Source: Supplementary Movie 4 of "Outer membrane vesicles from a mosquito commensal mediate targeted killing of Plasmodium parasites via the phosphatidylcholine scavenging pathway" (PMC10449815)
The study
The authors work on Serratia ureilytica Su_YN1, a mosquito gut bacterium that secretes a lipase called AmLip and releases outer membrane vesicles (OMVs). They purify these vesicles, add them to Plasmodium parasites and film the live cells.

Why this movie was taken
Asexual-stage Plasmodium falciparum 3D7 parasites, which live inside red blood cells, were co-incubated with 100 µg/ml OMVs from a Su_YN1 strain lacking the AmLip gene (ΔAmLip). A companion movie uses OMVs from the wild-type strain. Live imaging was on an inverted confocal microscope in a glass-bottom dish. The methods describe DiI-stained (red) OMVs, but the two frames checked are a single grey, bright-field-like panel with no colour. The methods give 30 s intervals for 10 min, but the file holds more distinct frames than that, so the real timing is unsure; no clock is visible. Scale bar 5 µm. The logo and Chinese text at top right are a video-editor watermark.

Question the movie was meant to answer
What happens, if anything, to the parasite and its host red blood cell during incubation with OMVs that lack AmLip?

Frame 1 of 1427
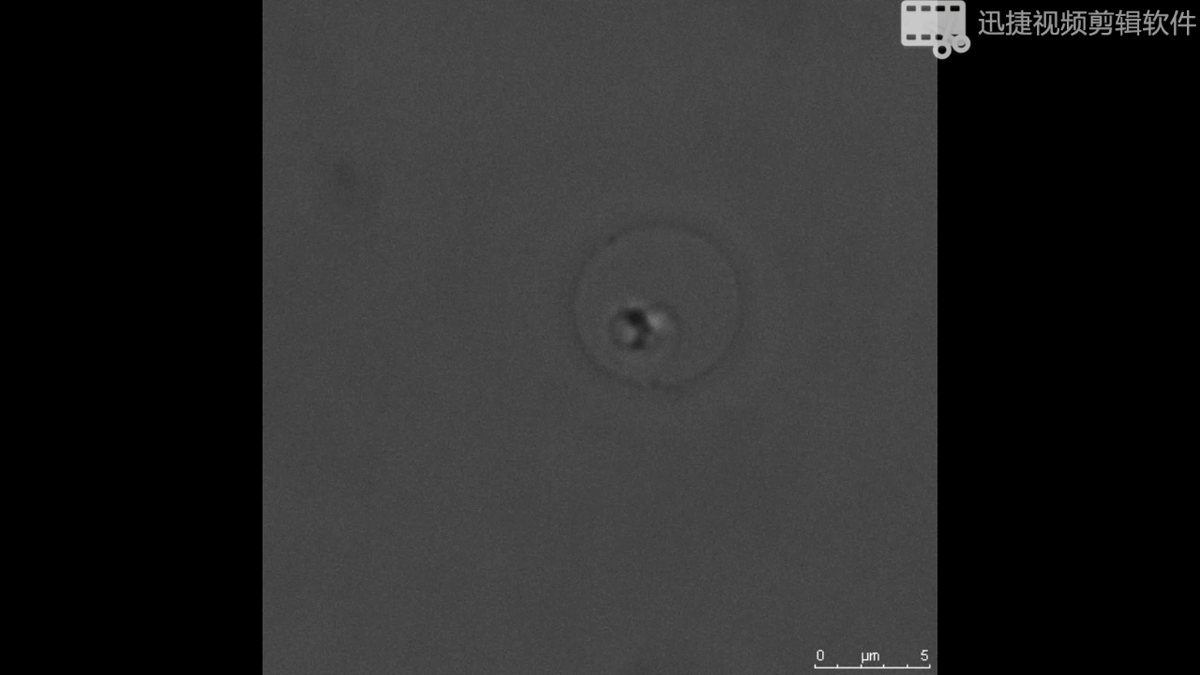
A single red blood cell is serving as home to a *P. falciparum* parasite, and at the start both still look structurally whole. The host membrane forms an unbroken, nearly circular outline about 7 µm across, normal for a human red cell. Off-centre inside it sits a compact, strongly refractile body nearly 3 µm wide, which is probably the parasite. Its dark core is probably haemozoin, the crystal made when the parasite digests haemoglobin in its food vacuole and detoxifies the released haem. That would suggest a parasite past the early ring stage, though I can't stage it firmly without a stain.

The parasite lives within a vacuole membrane inside the red cell membrane, so anything delivered from outside must cross or disrupt several lipid bilayers. Bacterial OMVs can carry enzymes to such membranes. Here the vesicles lack the lipase AmLip, so the movie tests whether the rest of their cargo is enough to damage parasite or host. Individual OMVs are generally too small to resolve in this view, so their contact with the cell can't be judged. The host interior matches the surrounding medium in brightness, and no biconcave dimple shows; this contrast alone can't tell me how much haemoglobin remains.

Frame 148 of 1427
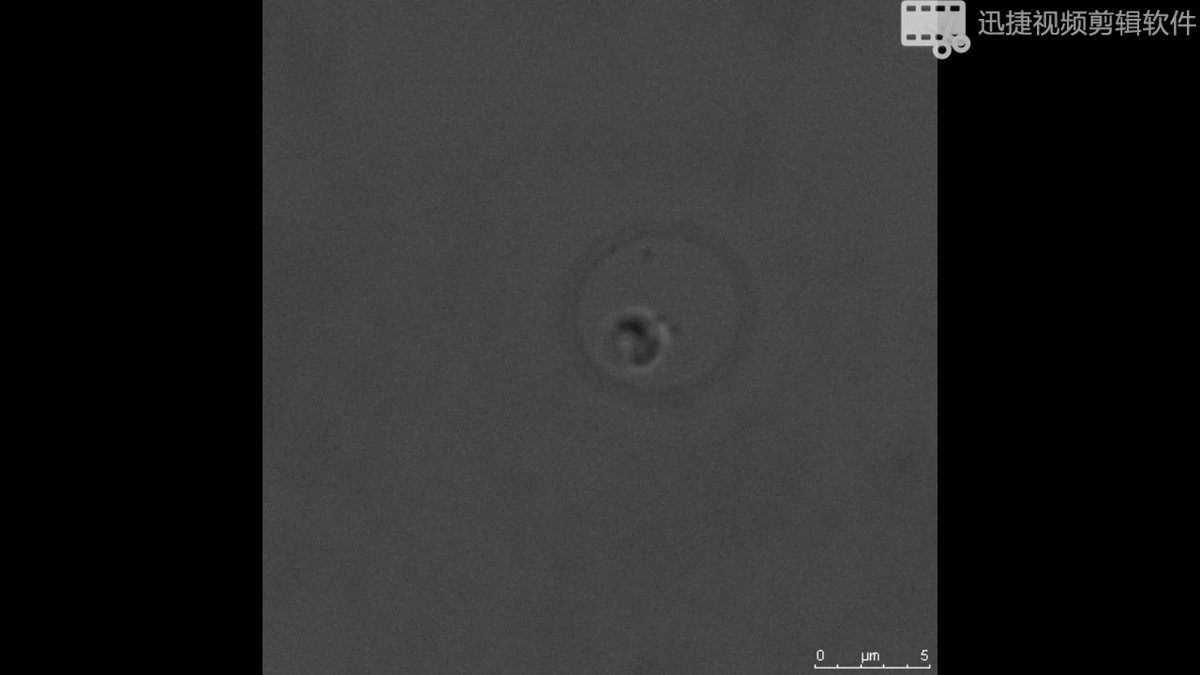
Parasite and host stay intact over this stretch, with no sign that the ΔAmLip vesicles have breached either one. The red cell keeps a closed, round outline of about 7 µm, without the swelling, blebbing or collapse expected if its membrane were failing. The parasite stays compact and in the same off-centre part of the host. Its dark core looks broader and blurrier now, but that look has come and gone along with the sharpness of the red cell's rim, so it is most likely the cell shifting through focus, not haemozoin dispersing or the food vacuole breaking down.

One small dark speck stays at the host's edge, possibly a particle stuck there or a feature of the membrane. A second has just appeared over the cell body. It could be a vesicle clump or debris above or below the cell, so it isn't evidence of uptake. Structural integrity doesn't prove the parasite is alive, and a slow leak of small molecules could go unseen.

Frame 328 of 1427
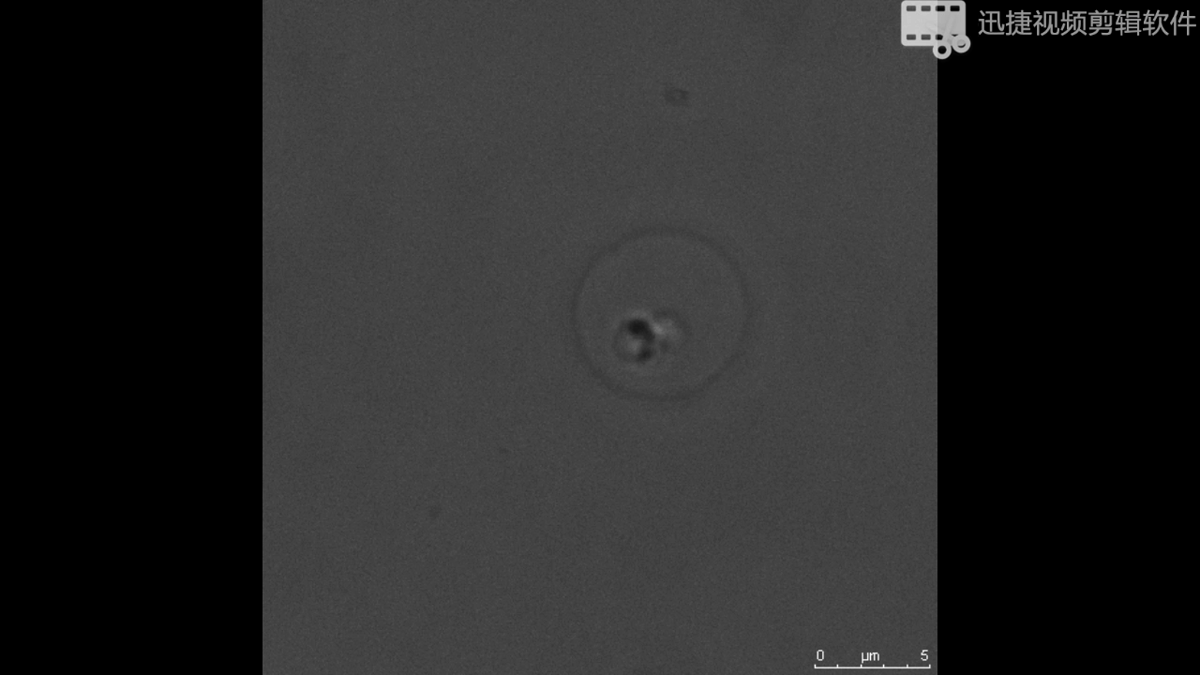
Parasite and host come through this interval structurally intact, so the ΔAmLip vesicles still cause no visible breach. The parasite's dark core first broadens and blurs until the host's rim almost vanishes, then within a few frames returns to a compact, high-contrast form just as the rim sharpens. That quick reversal strengthens the focus explanation: haemozoin spilling from a ruptured food vacuole would not be expected to regather. The red cell now shows a complete circular membrane, about 7.5 µm across, and its slightly larger apparent size fits the sharper focus better than osmotic swelling.

In this plane the parasite looks two-part, with the dark core beside a paler rounded lobe. The core is probably the haemozoin-bearing food vacuole and the lobe the rest of the parasite's body, though I can't exclude a neighbouring structure in the host.

The speck over the cell body vanished quickly, and other particles come and go in the medium, so it was probably drifting material, not something the cell took up. The edge speck fades as the rim blurs and returns at the same place on the membrane as the rim sharpens. That favours a fixed membrane feature or stuck particle over something that came loose.

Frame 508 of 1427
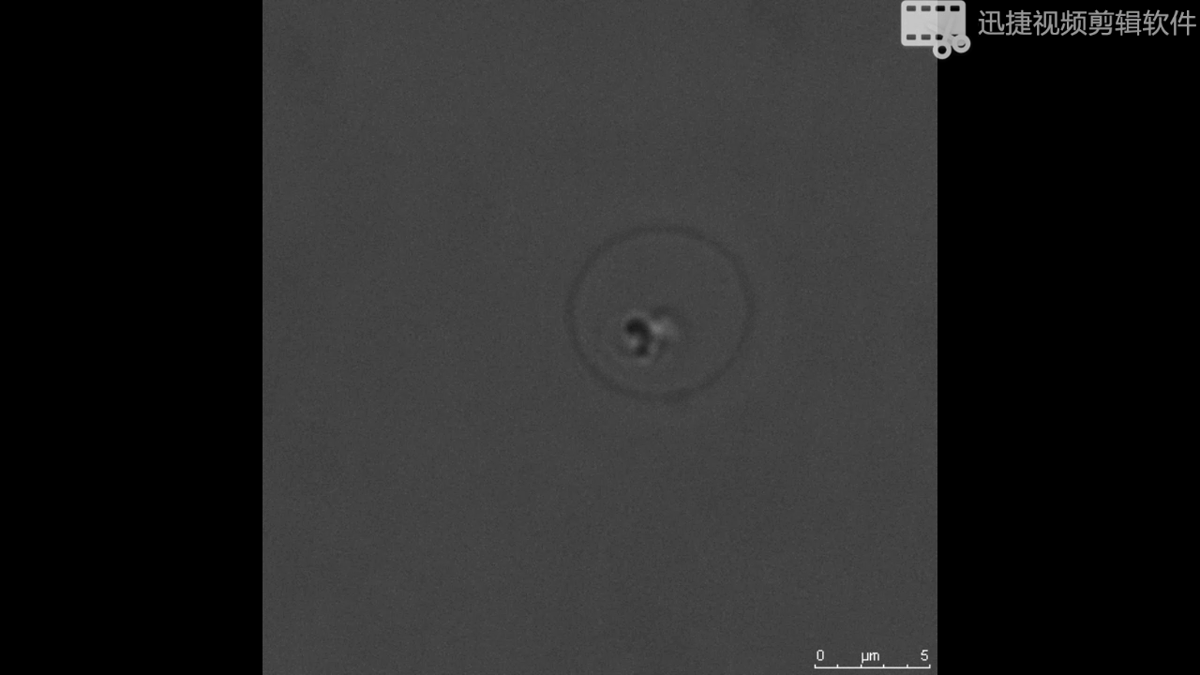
The parasite and its host again show no structural response to the ΔAmLip vesicles. The red cell keeps a closed, round membrane with no bleb or gap, and the parasite stays anchored in the same off-centre place. Its dark core blurs and broadens, then tightens again as the host's rim sharpens. The host's apparent width dips slightly and recovers to nearly 8 µm in step, so focus still explains this better than swelling or shrinkage, though a small real volume change can't be excluded.

At its sharpest, the core resolves into a curved cluster of dark grains beside the paler lobe, probably clumped haemozoin. The cluster keeps much the same orientation throughout. In many living trophozoites, haemozoin crystals tumble inside a fluid food vacuole, so their stillness here could mean tight packing, a later stage, reduced viability, or that the dark grains aren't free crystals. Intact structure therefore still argues against lysis, but doesn't show that the parasite is metabolically healthy.

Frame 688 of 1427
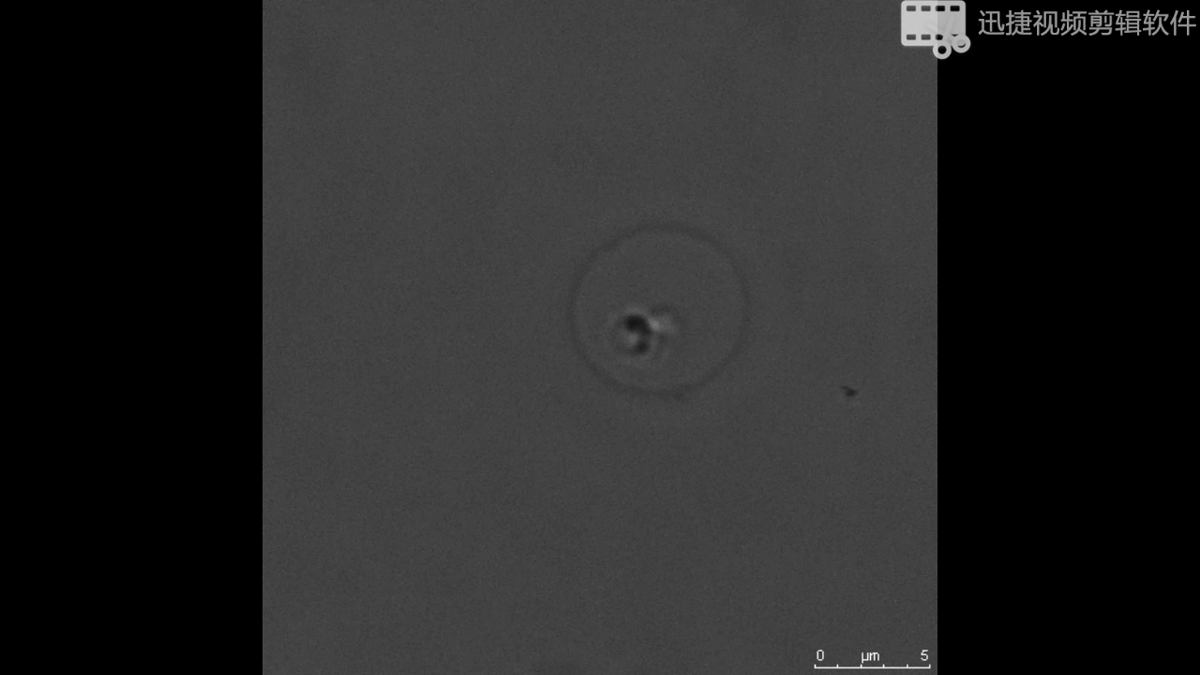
The parasite and its red cell show no structural response over this interval, so about halfway through the movie the ΔAmLip vesicles have still not visibly lysed either one. The host membrane stays closed and round. Its apparent width falls only slightly, to just over 7.5 µm, as the rim softens, within the range already seen with focus.

The dark grains, probably haemozoin, hold the same curved arrangement beside the paler lobe. Had the food vacuole burst, the grains would probably have scattered or begun to move freely. A faint rounded outline now surrounds them, which could be the edge of the vacuole or parasite, or just a diffraction fringe. Their continued stillness leaves the parasite's viability open.

Particles keep drifting through the medium, and one briefly overlies the host's rim without leaving a dent or gap. A faint smudge on the opposite side of the rim lasts longer and may be adhering material, but it can't be identified as OMVs.

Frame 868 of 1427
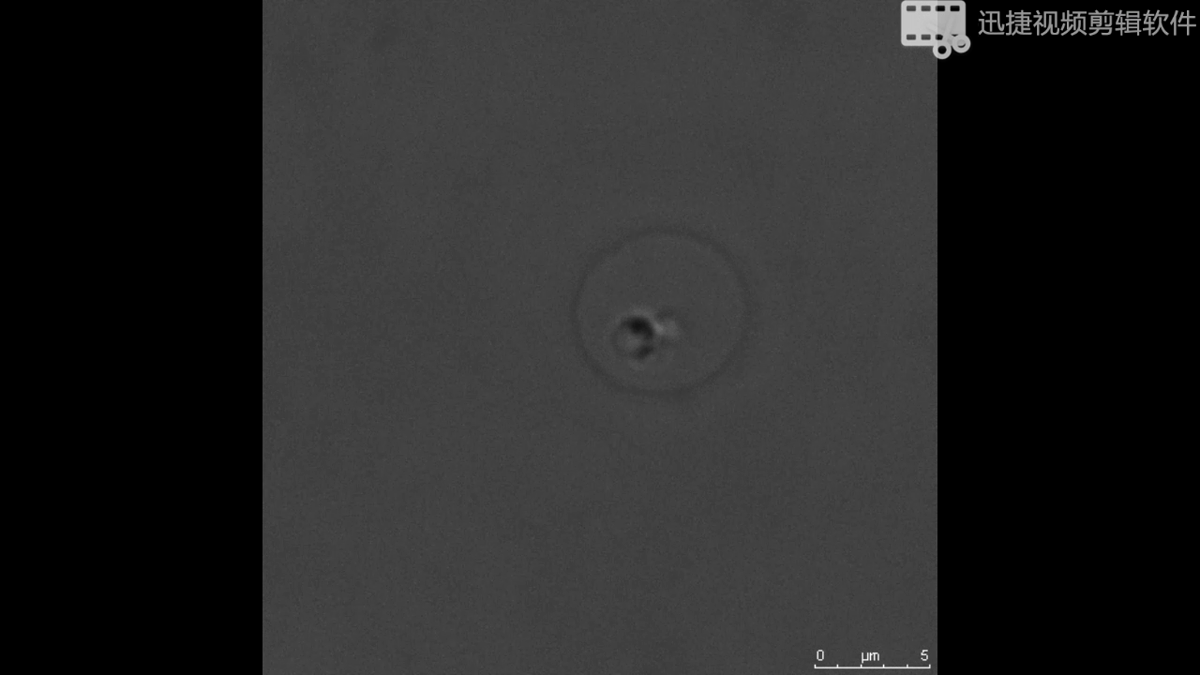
The parasite and its red cell again show no structural response to the ΔAmLip vesicles, extending the period without visible lysis to about 60% of the movie. The host membrane stays closed and round, and its small drop in apparent width to about 7.5 µm comes as the rim softens, within the range already explained by focus.

The probable haemozoin grains keep their curved arrangement beside the paler lobe, neither scattering nor tumbling. The rounded outline around them persists, which slightly favours a real vacuole or parasite boundary, though a diffraction fringe could persist too. The parasite's viability remains open.

Dark particles, some more than 1 µm across, pass through the medium without visibly docking on the host. They are too large to be single OMVs, so they are probably aggregates or debris. The smudge on the host's rim becomes fainter as the rim softens but keeps its place, so it is probably material stuck to the membrane or a feature of the membrane itself.

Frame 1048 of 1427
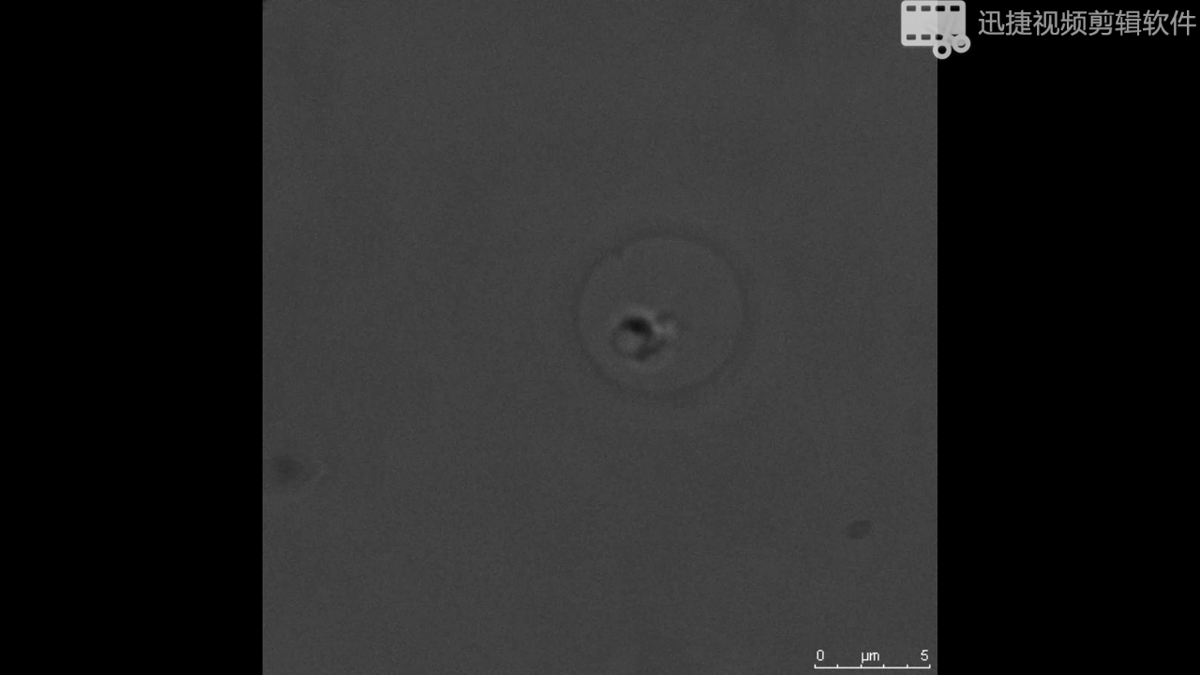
The parasite and host remain unlysed nearly three-quarters of the way through the movie, so cargo other than AmLip has still caused no visible rupture. The red cell stays closed and round, but its apparent width has edged down again, to about 7.4 µm. It has now narrowed over several intervals from about 7.8 µm. The rim has softened in step and the cell had a similar width in the first frame, so focus remains the likelier cause, though slow water loss can't be excluded.

The small dark dot on the host's rim, seen in the opening frames, becomes distinct again at the same place, roughly a quarter of the way round from the parasite. Its return as the rim softens shows a lasting feature of the membrane or a stuck particle coming back into focus, not new damage, and it doesn't grow into a bleb or gap.

The probable haemozoin grains stay clustered, although the lower ones now seem to reach toward the paler lobe. They looked much the same earlier whenever the core blurred, so focus probably explains it. This doesn't show the food vacuole opening or settle the parasite's viability.

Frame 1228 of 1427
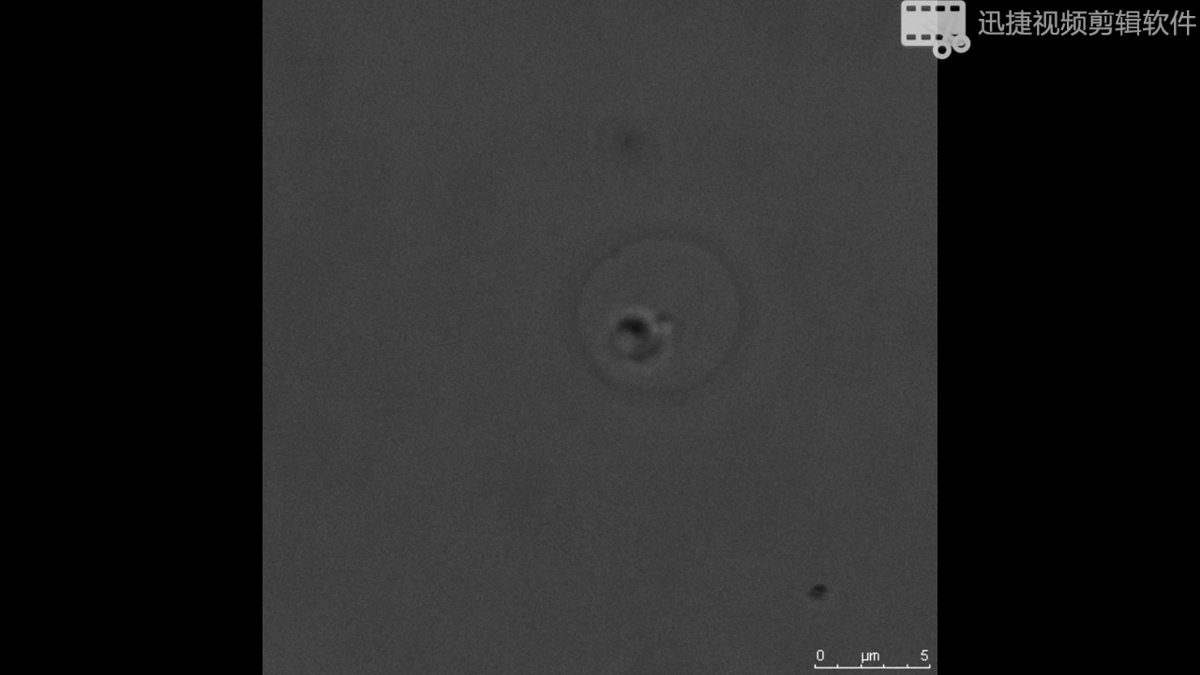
The parasite and its red cell remain unlysed about 86% of the way through the movie, so the ΔAmLip vesicles still cause no visible rupture. The host membrane stays closed and round at just over 7 µm, almost back to its starting width. The rim is again faint, so focus remains the simplest explanation, although slow water loss can't be excluded.

The small dark dot on the host's rim stays in its original place while other particles drift away, and no further dots join it. That favours something attached to the membrane or part of it over a passing particle, but it could also be a tiny fold and can't be identified as OMVs. Several dark particles sweep past or across the host. One lies over the cell beside the parasite, others touch the rim near the parasite and on the far side, and each is gone within a few frames without leaving a bleb or gap. A blurred shadow over the host also clears quickly, arguing against uptake.

The probable haemozoin grains keep their curved arrangement, so the food vacuole shows no sign of bursting. The parasite's viability remains unresolved.

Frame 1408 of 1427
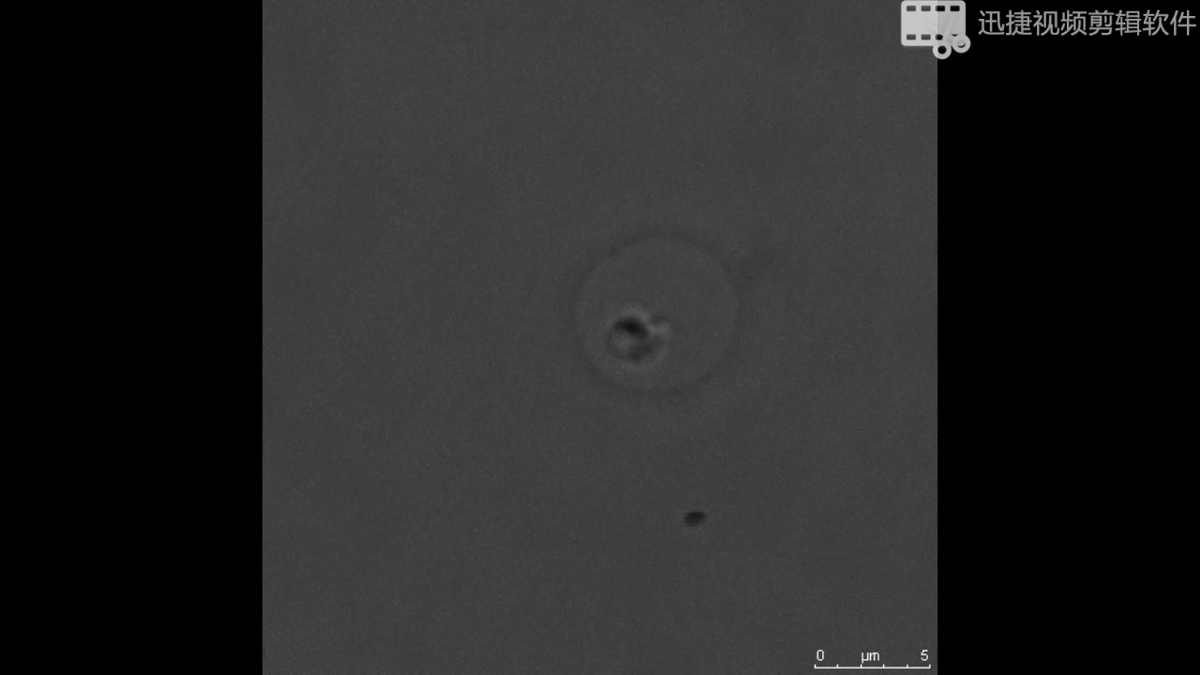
The parasite and its red cell reach almost the end of the movie without visible rupture, so nothing the ΔAmLip vesicles carry has lysed either one in the time filmed. The host membrane stays closed and round at just over 7 µm, close to its starting width. The earlier narrowing has levelled off, which argues against progressive water loss. The probable haemozoin grains keep their curved arrangement beside the paler lobe, so the food vacuole shows no sign of opening.

The small dot on the host's rim dims slightly but stays in place, still consistent with attached material or a tiny fold. A shadow beside the parasite clears quickly, so it was probably drifting material, not a change in the host.

In the companion movie with wild-type vesicles, two parasite-containing host cells narrow by roughly a third and their smooth outlines break up into rings of small beads, without an obvious burst. This host does neither, which fits AmLip, directly or indirectly, driving that membrane change. One cell, with no visible OMV contact or viability marker, can't exclude failed delivery, slower damage or a parasite already dead.

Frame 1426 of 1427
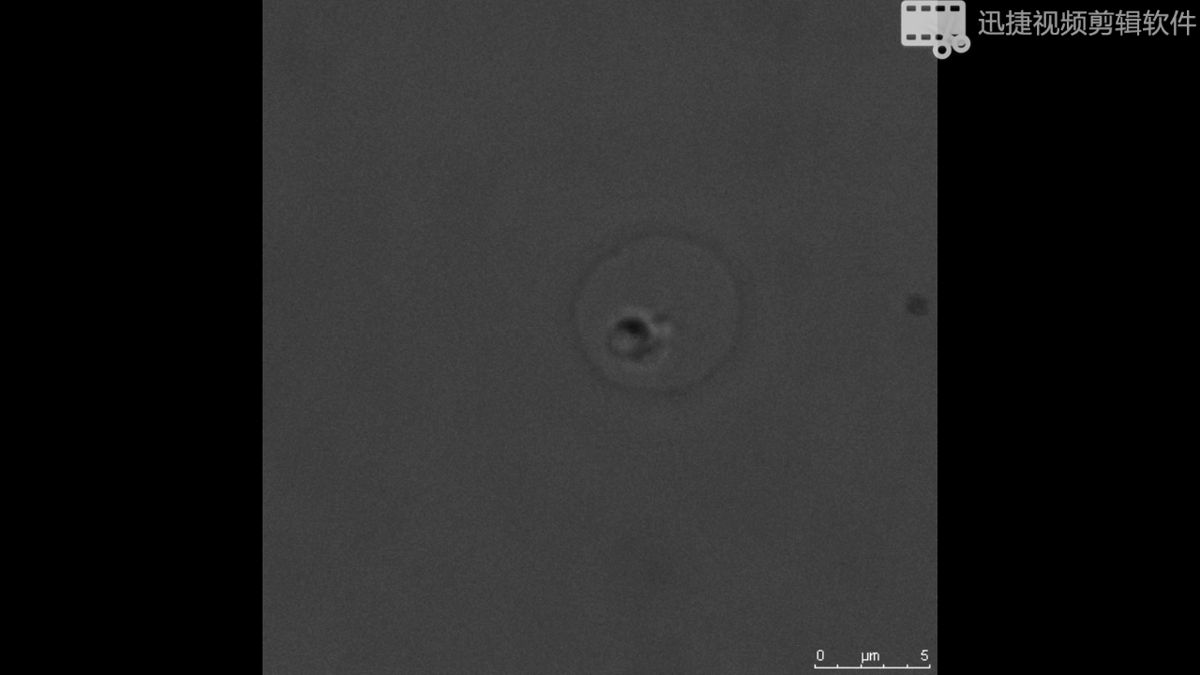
The parasite and its red cell end the movie as they entered this short last interval, with no visible rupture from the ΔAmLip vesicles. The host membrane remains a closed circle just over 7 µm across, and the probable haemozoin grains hold their curved arrangement beside the paler lobe.

Meanwhile, one particle in the medium blurs and fades as it probably drifts out of the focal plane, and another appears well away from the host. Time is therefore passing between these frames, so the grains' stillness is a property of the parasite and not of a frozen image. They are probably packed or held in place, but this still doesn't tell us whether the parasite is alive. The dot on the host's rim is faint but keeps its place, so it has stayed with the membrane to the end, though its nature is unknown.

For this one cell, the vesicles without AmLip caused no visible structural damage within the filmed period; subtler or later injury remains possible.

